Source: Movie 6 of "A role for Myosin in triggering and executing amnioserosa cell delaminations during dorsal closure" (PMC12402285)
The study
The authors film living Drosophila embryos during dorsal closure, when the lateral epidermal sheets move to the dorsal midline over the amnioserosa, an extra-embryonic tissue. Some amnioserosa cells leave the tissue basally (delaminate). They change non-muscle Myosin activity and follow these cells.

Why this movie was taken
It is a whole-tissue perturbation. Genotype AS-GAL4, ECad:GFP/UAS-MbsN300: the amnioserosa expresses a constitutively active myosin phosphatase subunit, meant to lower Myosin activity. One panel, dorsal side imaged, inverted grey: dark is E-cadherin-GFP, marking cell junctions. Projection of confocal sections, one frame every 2 min, printed clock -40 to 194 min; 0 is when the two posterior spiracles first meet at the dorsal side. Scale bar 10 µm.

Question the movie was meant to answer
With Myosin activity changed across the amnioserosa, which cells delaminate, how many and when?

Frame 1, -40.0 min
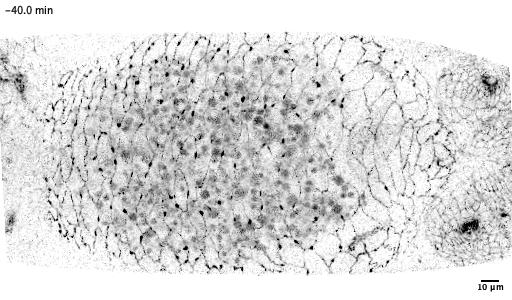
The amnioserosa, a one-cell-thick sheet of large, flat cells, still covers most of this embryo's back. Closure is at an early stage: the small-celled epidermis remains far to the sides, and the two posterior spiracles, probably the dense E-cadherin patches ringed by tiny cells, are still wide apart.

In normal closure, amnioserosa cells shrink their apical surfaces through pulses of actomyosin contraction, an actomyosin cable runs along the epidermal edge, and the epidermal sheets zip together at the two ends. E-cadherin junctions carry these forces from cell to cell. Meanwhile a minority of amnioserosa cells constrict apically and leave basally. Here MbsN300 should keep myosin light chain dephosphorylated across the amnioserosa, testing whether delamination depends on the tissue's own contractility.

At present the amnioserosa cells are broad, and toward both ends many are stretched from side to side. Their junctions are thin, with E-cadherin concentrated in spots, many probably at vertices where cells meet. No cell can be called delaminating from a single time point. Rounded blobs in the centre are probably autofluorescent yolk beneath the sheet; they obscure junctions there, so apparent gaps need not be missing adhesion. Nor can low Myosin activity be read from shape alone.

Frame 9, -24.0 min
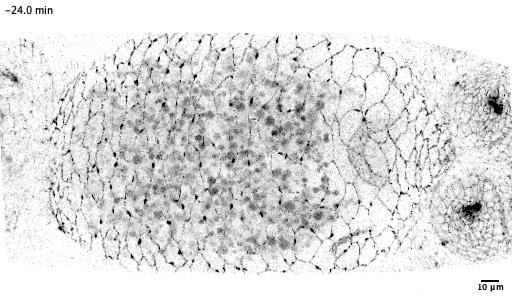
Dorsal closure is advancing even though this amnioserosa expresses the active phosphatase subunit. The two posterior spiracles draw steadily together, from roughly 80 to 60 µm apart, as the epidermis carrying them moves toward the midline. AS-GAL4 should leave epidermal Myosin untouched, so the cable at the epidermal edge may be doing some of this work. Residual amnioserosa contraction could add to it, and without a control the speed says nothing about how far Myosin activity fell.

The amnioserosa changes shape at both ends. Its front margin becomes more rounded, and near the rear several cells go from stretched, uneven outlines to broad, rounded polygons. That could reflect lower or more even tension, but the closing epidermis also reshapes these cells.

E-cadherin junctions stay continuous where they are clear of yolk, so the sheet holds together. No cell can be followed shrinking to nothing. One bright spot where rear junctions now meet is probably just a vertex. Over the yolk, an early delamination could be missed.

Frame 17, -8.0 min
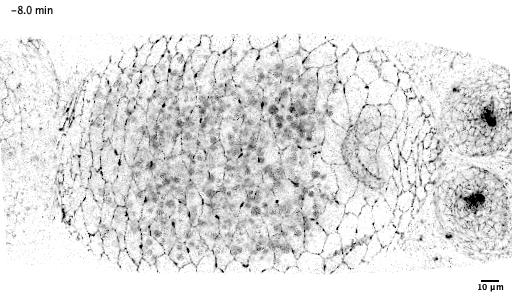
Closure continues at both ends. The posterior spiracles move from about 60 to 47 µm apart, centre to centre, and the rims of their domes now nearly touch. The amnioserosa shortens by several micrometres at front and rear, where its cells lie packed in narrow side-to-side files. E-cadherin is concentrated along a few closely aligned junctions on one side of the front margin. This fits epidermis advancing from the ends and probably compressing these cells lengthwise, though some remaining contraction of their own could contribute.

Larger rear cells stay broad, so whatever Myosin activity remains is not visibly constricting them. The bright rear meeting point noted earlier loosens into separated vertices as junctions rearrange, which supports a remodelled vertex rather than a cell about to leave. The crescent-shaped double contour there is probably gut epithelium beneath the sheet, not amnioserosa junctions.

No cell can be followed through delamination. Yolk still hides much of the centre, so this is not a count of zero.

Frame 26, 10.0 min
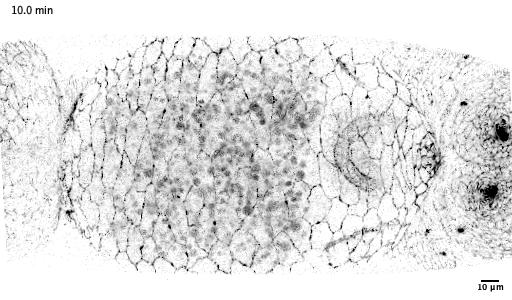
The posterior spiracles meet and the rear corner of the amnioserosa opening takes shape. The spiracle domes come into contact around 0 min and keep pressing together, bringing their centres from about 47 to 34 µm apart at close to the earlier pace. The rear epidermal margins now converge on a point between them, probably marking the start of posterior zippering, though no seam can be resolved.

Just inside that point, amnioserosa cells become a compact cluster of small apices with dense E-cadherin. The cluster appears from about -2 min and becomes more distinct by 10 min. The converging epidermis may be crowding these cells, or they may retain enough Myosin to constrict. Membrane tilting or overlap in the projection could also darken the junctions. None can be followed to disappearance, so they are candidates for later loss, not delaminations.

At the front, the aligned junctions merge into a thick band, probably cells folding or tucking at the margin. Larger rear cells away from the cluster stay broad, so crowding remains local.

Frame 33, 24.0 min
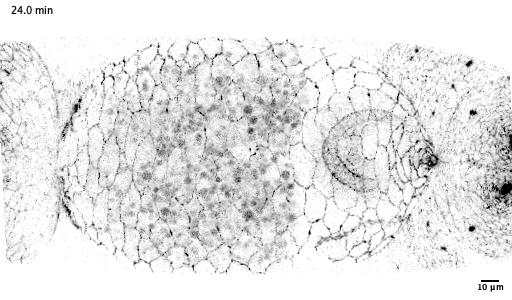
The rear corner sharpens into a point, and posterior zippering has probably begun, although no seam is resolved. The posterior spiracles draw closer, to roughly 26 µm apart with one partly out of the field, and shift about 9 µm rearward of the corner, which itself hardly moves. More epidermis therefore separates the spiracles from the corner, as joining or stretching of the flanks could produce, while the amnioserosa's length hardly changes.

The small-apex cluster condenses against the corner, and the cells in front become curved, nested files around it. This graded crowding fits amnioserosa being squeezed and perhaps tucked under the epidermis, though residual constriction is possible. Individual apices in the cluster cannot be followed to disappearance.

At the front, E-cadherin builds a second thick band on the opposite side of the margin, so probable folding now affects both sides. Over the yolk, E-cadherin spots cluster beside a small clear area; they could mark a shrinking apex or ordinary vertices, making this a candidate only.

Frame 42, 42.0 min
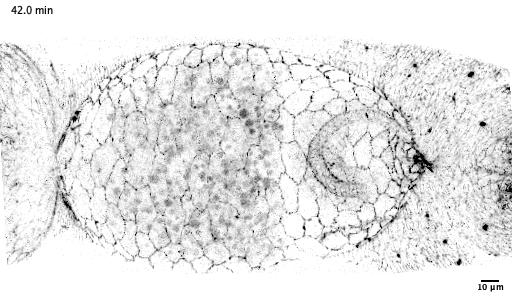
The lateral epidermis now visibly encloses this amnioserosa. One flank's margin, earlier largely outside the field, sweeps in as a smooth arc nearly from front to rear. Such a smooth edge fits a tensioned epidermal cable, though Myosin is unlabelled. The opposite flank is still cut off in the middle, so slight embryo rolling may contribute.

Posterior zippering becomes more convincing. E-cadherin-rich spots in the epidermis shift about 6 µm rearward, while the corner moves a few micrometres forward. By 40–42 min the small-apex cluster has compacted into a dense E-cadherin knot with a short tail behind the corner, probably amnioserosa being tucked beneath new seam. The individual apices cannot be resolved, so this is not countable delamination.

Broad rear cells beyond the crowded files persist without obvious constriction. The probable gut crescent slides about 8 µm forward beneath them, revealing more junctions. The candidate over the yolk cannot be followed to closure and remains unresolved.

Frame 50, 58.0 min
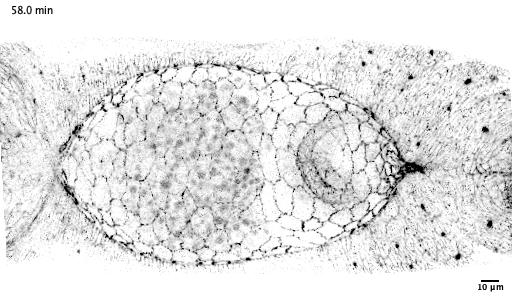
Closure now draws both flanks inward while the rear zips. One epidermal margin advances about 11 µm and the opposite margin, previously cut off, enters the field, so the opening narrows from more than 125 to about 110 µm. Because both sides converge, embryo rolling alone cannot explain the motion.

The rear corner moves roughly 8 µm forward while E-cadherin-rich spots in the nearby epidermis hardly shift along the body axis. A faint midline trace now extends behind the corner, making a growing seam the best explanation. The E-cadherin knot lengthens into a tail there, as expected if amnioserosa is gathered beneath it.

Amnioserosa cells along both flanks become narrow files parallel to the epidermal edge, probably squeezed or tilted under it, while interior cells mostly stay broad. At the front, the margins become more pointed, perhaps as an anterior corner forms. Small apices still crowd the rear corner, but none can be followed individually into the knot, so no delamination can be counted.

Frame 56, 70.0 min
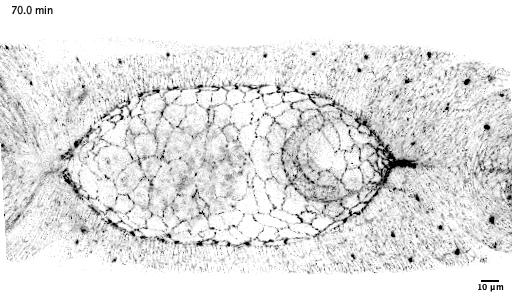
Closure quickens as both epidermal flanks converge: one margin advances about 12 µm and the other about 10 µm, narrowing the opening from roughly 110 to 87 µm in 12 min, faster than the narrowing measured before. A tensioned epidermal cable and residual amnioserosa contraction could both contribute; junction labelling cannot separate them.

As the yolk haze thins, a few single amnioserosa cells inside the sheet can be seen shrinking their apices while neighbours stay broad. One, just inside the marginal row, narrows from about 7 µm at 66 min to 3 µm at 70 min. Another, toward the opposite flank, falls from about 140 to 35 µm² between 62 and 68 min. A third, near the midline, tapers to a triangle. None has closed yet. Cells still separate all three from the margins, so this looks like the start of delamination and tucking explains it poorly.

The rear corner moves another 6 µm or so forward. Several small apices crowding it merge into the E-cadherin knot, which moves most of that way with it, as collective tucking would produce. At the front, the margins converge to a sharper point with a faint line ahead, so anterior zippering is probably beginning. The probable gut crescent moves about 9 µm forward beneath the sheet.

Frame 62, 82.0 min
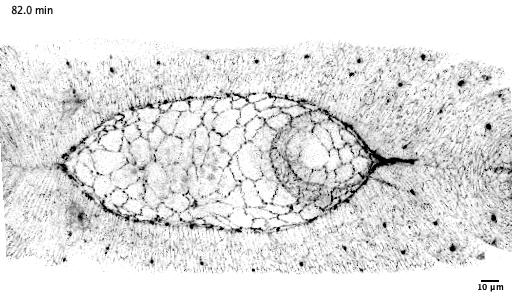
Three interior amnioserosa cells lose their apices, probably by delamination. One, a row inside the margin, closes to a slit and by 74 min is a single junction with a dense E-cadherin spot at each end; the junction then shortens. A cell in this study's control embryo also leaves a new junction this way. Near the midline, roughly 30 µm from either margin, a triangular apex shrinks to a point by about 78 min as neighbouring junctions converge on it. Toward the opposite flank, a small ring collapses into a dense spot by 78-80 min, beside a slit-like cell that persists. Only apical junctions are labelled, so exit through the basal side is inferred.

Lateral closure slows: the opening narrows from about 87 to 75 µm, roughly half the previous rate. The rear corner advances about 9 µm while nearby epidermal landmarks move only 3-4 µm, supporting further seam formation rather than tissue drift alone. The E-cadherin knot draws out into a thinner tail, from about 13 to 22 µm long, with its rear end hardly moving, so amnioserosa is probably left beneath the new seam. Narrow marginal files beside the corner are increasingly compressed into the dark rim.

At the front, the margins meet in a sharp corner with a midline trace ahead, strengthening the case for anterior zippering.

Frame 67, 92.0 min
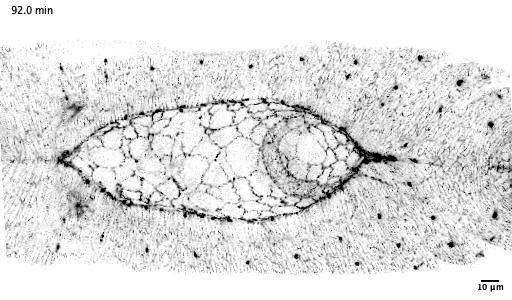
Interior amnioserosa cells go on losing apical area one by one. The slit-like cell left beside the collapsed ring closes by about 92 min, its two long junctions merging into one thick E-cadherin junction between larger neighbours. Two more apices shrink, each with a row of cells between it and the margin: one in the front half falls from about 86 µm² at 82 min to under 20 at 90 min, the other, near mid-length, from about 50 to under 10 µm² by 92 min. Their broad neighbours persist, so selective constriction with delamination fits better than general crowding, though the force is unmeasured.

This embryo keeps closing steadily from the flanks while both ends probably continue to zip. The opening narrows from about 75 to 67 µm, close to the previous rate. Its rear corner advances roughly 6 µm while nearby epidermal landmarks move 2-3 µm forward, so the seam probably gains only a few micrometres. At the front, epidermal landmarks slide about 3 µm forward past a nearly stationary corner, evidence for slow anterior zippering too.

The E-cadherin tail breaks up behind the rear corner: a spot separates from about 86 min and stays nearly in place as the corner moves away. That remnant of amnioserosa may be sinking, pulling apart or losing junctions. Flank files crowd further under the margins.

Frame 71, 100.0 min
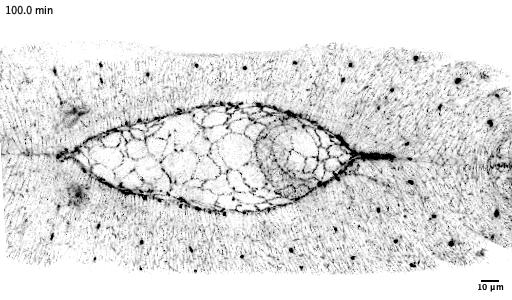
Two more interior amnioserosa cells finish losing their apices. The shrinking apex in the front half and the small ring near mid-length each collapse into a dense E-cadherin spot by 94-96 min, where their neighbours then meet. A row of cells still separated each from the margin as it closed, so delamination is the best reading, although basal exit is not seen. The thick junction left by the earlier slit-like cell persists between its broad neighbours.

Closure now zips clearly from both ends while the flanks converge steadily, narrowing the opening from about 67 to 61 µm, near the previous rate. The rear corner advances another 6 µm or so past epidermal landmarks that move only 0-2 µm, and its E-cadherin tail lengthens from about 18 to 23 µm, its rear end nearly fixed. The remnant spot behind it fades, as expected of amnioserosa sinking or losing junctions. At the front, from about 96 min, the opening's apex retreats a few micrometres rearward, leaving E-cadherin knots ahead of it, while nearby epidermis slides about 3 µm forward and the midline trace sharpens. Two-ended seam formation best explains this.

Several broad interior cells look rounder, including the one ahead of the probable gut crescent. They could be slackening or bulging as the sheet is squeezed, but tension is unmeasured.

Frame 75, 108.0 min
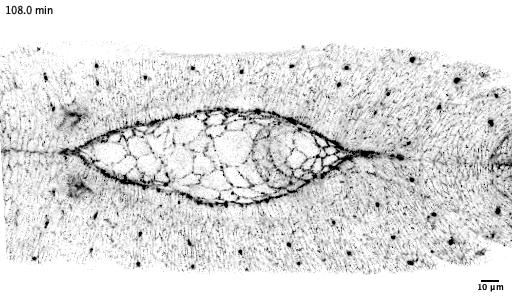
Closure continues from flanks and ends without a clear change of pace: the opening narrows from about 61 to 54 µm, and its rear corner moves 5-6 µm forward past epidermal landmarks that shift only 0-2 µm. At the front, the apex retreats another 2-3 µm rearward while nearby epidermis slides forward and the midline trace darkens, fitting a longer anterior seam.

Behind the rear corner, the E-cadherin tail changes from a thick band into a thinner, uneven one, extending from about 23 to 33 µm with a spot at its end. Amnioserosa left beneath the seam is probably being stretched as both ends separate, perhaps also sinking or losing junctions.

Just behind the foremost broad amnioserosa cell, a narrow cell closes until by 106-108 min one junction remains between its rounder neighbours. It resembles the earlier slit closures, but it lies where the converging margins already crowd the sheet, so squeezing is possible too. One oval cell on a flank flattens against the margin and its neighbours become small and E-cadherin-dense, but it remains visible, so crowding explains it as well as constriction. The broad cell ahead of the probable gut crescent persists, perhaps slightly smaller.

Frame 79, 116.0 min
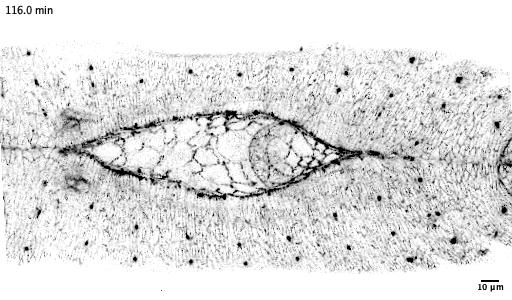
Closure continues at much the same pace, narrowing the opening from about 54 to 47 µm while both ends zip. The rear corner still advances 3-4 µm, but the epidermis behind it now shifts 3-5 µm rearward, and epidermis at the front moves 2-5 µm forward. The flanks are probably elongating along the body axis as the seams grow. The amnioserosa remnant's E-cadherin tail stretches to roughly 40 µm and breaks into segments; its end moves rearward with the epidermis, suggesting it is anchored there.

In the front half, a small triangular amnioserosa cell against one margin collapses between 110 and 114 min into E-cadherin spots that join the rim. Unlike the earlier interior losses, it touches the epidermis, so being tucked under it explains the loss as well as basal delamination. The foremost broad cell also shrinks as the corner closes on it. On the opposite flank, E-cadherin-dense small apices crowd further into the rim. Broad interior cells persist above and ahead of the probable gut, which slides forward about 3 µm.

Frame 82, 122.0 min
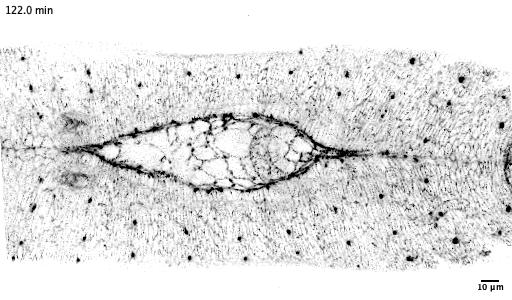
The rear corner now closes in a burst. It jumps about 12 µm forward in 6 min, nearly all between 120 and 122 min, while the nearest epidermal landmarks barely move and those further back shift 3-5 µm rearward. The opening narrows only at its usual pace, from about 47 to 41 µm. The cluster of small apices is swallowed as the margins pinch together: several collapse between 118 and 122 min into a double E-cadherin strand behind the corner. Two separate strands suggest edges pressed together with crushed amnioserosa between them, so the fused seam probably lags behind this advance.

At the front, the apex retreats about 6 µm, and the foremost broad amnioserosa cell shrinks to roughly half its length and rounds up. It persists, and its place in the closing corner favours squeezing over autonomous constriction.

The E-cadherin remnant thins into dots spread over some 50 µm. Broad interior cells, including the one ahead of the probable gut, remain. The losses in this interval are marginal and collective, unlike the earlier single interior closures.

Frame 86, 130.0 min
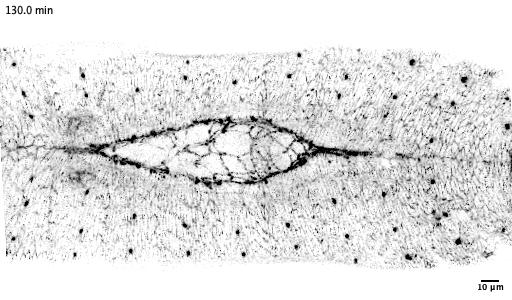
The opening keeps narrowing at its usual pace, from about 41 to 36 µm, but the rear burst is over: the corner gains only about 3 µm. Behind it, the double E-cadherin strand condenses into a single thick band from about 126 min. The pressed edges are probably joining into a seam, with crushed amnioserosa still contributing to the band. A gap now separates this band from the older remnant dots as the epidermis further back shifts about 3 µm rearward.

At the front, where nearby epidermis slides 3-5 µm forward, the foremost amnioserosa cell shrinks stepwise until only E-cadherin spots remain, another marginal loss that squeezing could explain. The small rear apices are also compressed into the rim.

In the interior, a small apex beside the large cell ahead of the probable gut narrows until its junctions form an oblique strand. It resembles the earlier slit-like interior closures, but the sheet is now so crowded that stretching or overlap could look the same. Its large neighbour persists.

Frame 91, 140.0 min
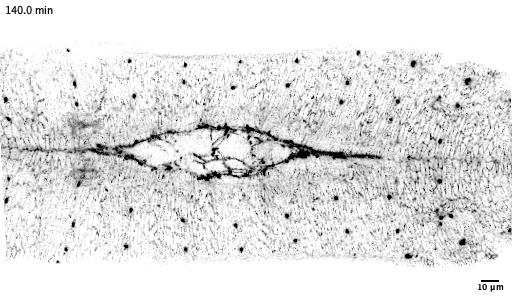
The opening closes slightly faster, narrowing from about 35 to 28 µm, and both corners advance roughly 10 µm. Epidermal landmarks move outward from the middle, 1-5 µm at the rear and progressively further at the front, so seam growth and elongating flanks both contribute. The rear E-cadherin band lengthens from about 29 to 43 µm. At the front, the retreating apex leaves E-cadherin knots, probably trapped amnioserosa.

Small amnioserosa apices in the rear corner collapse into the rim around 132-134 min, leaving a clearer triangular area. Interior cells become crowded: on one flank their junctions bend into nested curves, as expected of buckling under compression, and some junctions toward the front end abruptly. Those cells may be dipping out of the projection, though junction loss is possible.

A small ring-shaped apex near the other flank shrinks from about 134 min into a dense spot; it could be delaminating, but it lies close to the advancing margin, so tucking explains it equally well. The oblique strand condenses without resolving, and its large neighbour persists.

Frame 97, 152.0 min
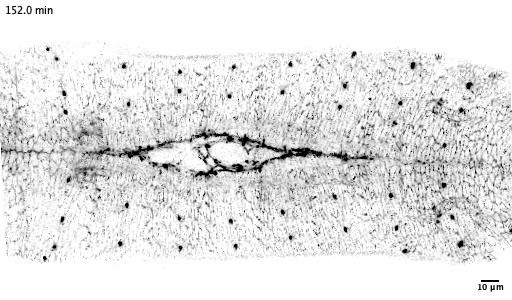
The two zippers bring the ends together faster than the flanks converge: the opening narrows from about 28 to 22 µm, but loses roughly 16 µm of length. Nearby epidermis slides about 3 µm forward. Relative to it, the front corner gains more seam than the rear one, about 11 against 5 µm, if this drift is representative.

Behind the rear corner, the thick E-cadherin band thins and breaks into spots. Trapped amnioserosa is probably sinking or losing junctions while the epidermal seam matures beyond it.

The nested amnioserosa apices along one flank shrink into small rings and then collapse progressively into the rim, leaving about one ring distinct by 152 min. The oblique strand on the opposite side shortens as the margin reaches it. Crowding and tucking explain both changes, so the strand weakens as a delamination candidate. Their large neighbour persists, flattened into an oval along the body axis, without obvious constriction. Few junctions are visible in the front half, where cells may be broad or dipping out of the projection.

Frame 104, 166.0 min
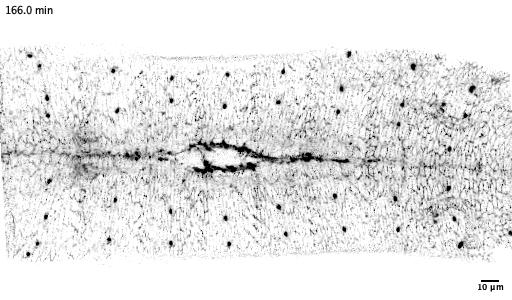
The front zipper now does most of the closing. The opening loses roughly 35 µm of length, about 20 µm of it at the front, while narrowing only from about 22 to 16 µm. Epidermis near the front corner slides 4-6 µm forward as the corner retreats, so most of this is new seam. The front margins first draw into two close parallel E-cadherin lines, then break into paired spots after about 162 min. Probably the junctions remodel as the edges meet, with little amnioserosa caught there, unlike at the rear, where a thick band trails.

A narrow amnioserosa apex spanning the opening ahead of the large persistent cell closes until its two long junctions merge into one strand by about 160 min. It is a plausible interior loss, but it touches both margins, so crushing explains it equally well. The remaining small rings along the flank condense into clumps, some beside the rear seam, fitting tucking. The large cell persists but flattens further, and the broad area ahead of it shrinks sharply.

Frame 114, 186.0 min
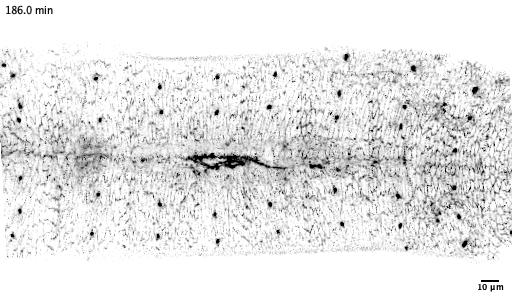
The opening is nearly shut, and the last amnioserosa apices are being pressed together as the flanks meet. The gap, about 16 µm wide before, is now only E-cadherin-dense rims 7-9 µm across with a few thin slits between them, so closure is not yet complete. Epidermal landmarks beside the gap move 2-4 µm inward on each side and about 5 µm forward, with larger forward shifts nearer the head, as the flanks keep elongating.

The large persistent cell finally collapses. Its rear part pinches shut by about 176 min, leaving a small triangle that narrows to a slit by 186 min. Both rims converge on it, so squeezing and tucking explain this better than a solitary delamination, though late constriction is possible. The apex ahead is crushed too.

At the front, the paired spots thin into a fine midline trace. Behind the opening, the thick band breaks into a thin strand and a detached remnant, as trapped amnioserosa probably sinks or loses junctions beneath the seam.

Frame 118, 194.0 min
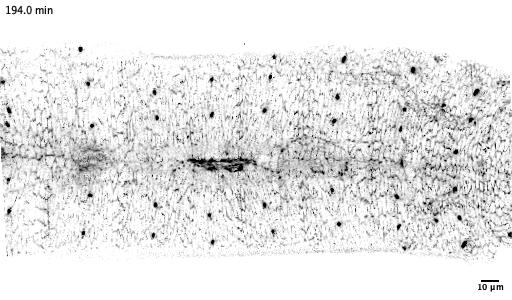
Closure is all but complete as the movie ends. The last amnioserosa apices are flattened into a compact E-cadherin band about 38 µm long and 6-7 µm wide, still split by slits, so final fusion is not shown. Both flanks shift slightly the same way, suggesting embryo rolling, but paired epidermal landmarks across the gap still draw about 1-3 µm closer.

Behind the gap, the rear strand persists to 192 min and then largely fades by 194 min, while the detached remnant fades more gradually. Sinking out of the imaged depth fits the sudden loss better than gradual junction breakdown, though both may occur. The probable gut outline appears more clearly there. The striated patch under the front seam stays put while epidermis slides 3-4 µm forward over it, so it is probably deeper tissue.

Overall, most of this amnioserosa vanishes by crowding and tucking at the margins, but at least six interior apices closed one by one between about 74 and 96 min, probably by delamination. So a tissue meant to have lowered Myosin activity can still lose single cells; early yolk haze makes that number a minimum.

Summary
Dorsal closure moves the epidermis over the amnioserosa, normally driven by amnioserosa contraction, an epidermal actomyosin cable and zippering. Here, with MbsN300 presumably lowering amnioserosa Myosin activity, closure still runs nearly to completion, but slowly: the study's control embryo is all but shut by about 130 min, when this opening is still some 35 µm wide. The posterior spiracles meet at 0 min. Small amnioserosa apices then crowd the rear corner, where an E-cadherin knot forms by 42 min and draws out into a tail beneath the probable new seam. Both flanks converge visibly from about 58 min, and the opening narrows from about 110 to 61 µm by 100 min, when both ends zip clearly. Meanwhile single interior apices close, mostly at 74-96 min. The rear corner jumps forward at 120-122 min; the front does most of the zipping after about 140 min. Marginal cells merge into the rim, while broad interior cells last longer. By 194 min the last apices form a slit-bearing band about 38 µm long. Neither Myosin nor tension was measured.

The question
The movie answers partly: some cells probably still delaminate. At least six interior apices shrink and close with other amnioserosa cells between them and the margin. Two narrow to a slit and leave one new junction (about 74 and 92 min), as a cell in the control embryo does. Four shrink to a point or dense spot (about 78, 78-80 and, for two, 94-96 min). One lies roughly 30 µm from either margin. All are in the front half or middle of the sheet. Basal exit itself is not seen. A narrow cell near the front (106-108 min) and later losses beside the margins (110-160 min) may instead be squeezing or tucking. Six is a minimum, because yolk hides the centre until about 66-80 min, so neither the total nor the first exit is known, and a change from control cannot be judged from one embryo each. The genotype is well supported: the second supplementary file is the cropped Movie 1B, confirming the shifted numbering, and broad cells stretched side to side match published MbsN300 embryos (PMC3997421), whereas the next file shows the small, precociously contracted amnioserosa reported for ctMLCK.

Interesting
1. The two seams differ. The rear leaves a thick E-cadherin band (100, 130 min); the front later leaves paired spots and a fine trace. In the control embryo both seams keep a thick band. Less amnioserosa may be trapped at the front here. The difference is clear; its cause is a guess. Amnioserosa-specific membrane and nuclear markers, viewed in cross-section, would test it.

2. The rear corner advances about 12 µm, nearly all between 120 and 122 min, while flank convergence keeps its pace, and a double strand forms behind it. Crowded amnioserosa may resist zippering and then yield. The jump is fairly certain; the mechanism is speculative. Ablating the crowded apices beforehand, with tension measurements and control embryos, would test it.

3. Neighbouring cells behave very differently: some apices collapse within 10-15 min while a large cell ahead of the probable gut stays broad until about 176-186 min. Uneven residual Myosin could explain this, as could cell-specific death signals or support from tissue beneath. In other MbsN300 embryos, amnioserosa cells are more fluid-like and recoil slowly after laser cuts (PMC3997421). The contrast is well supported; the cause is not. A Myosin reporter and a caspase sensor followed in the same cells would distinguish these.

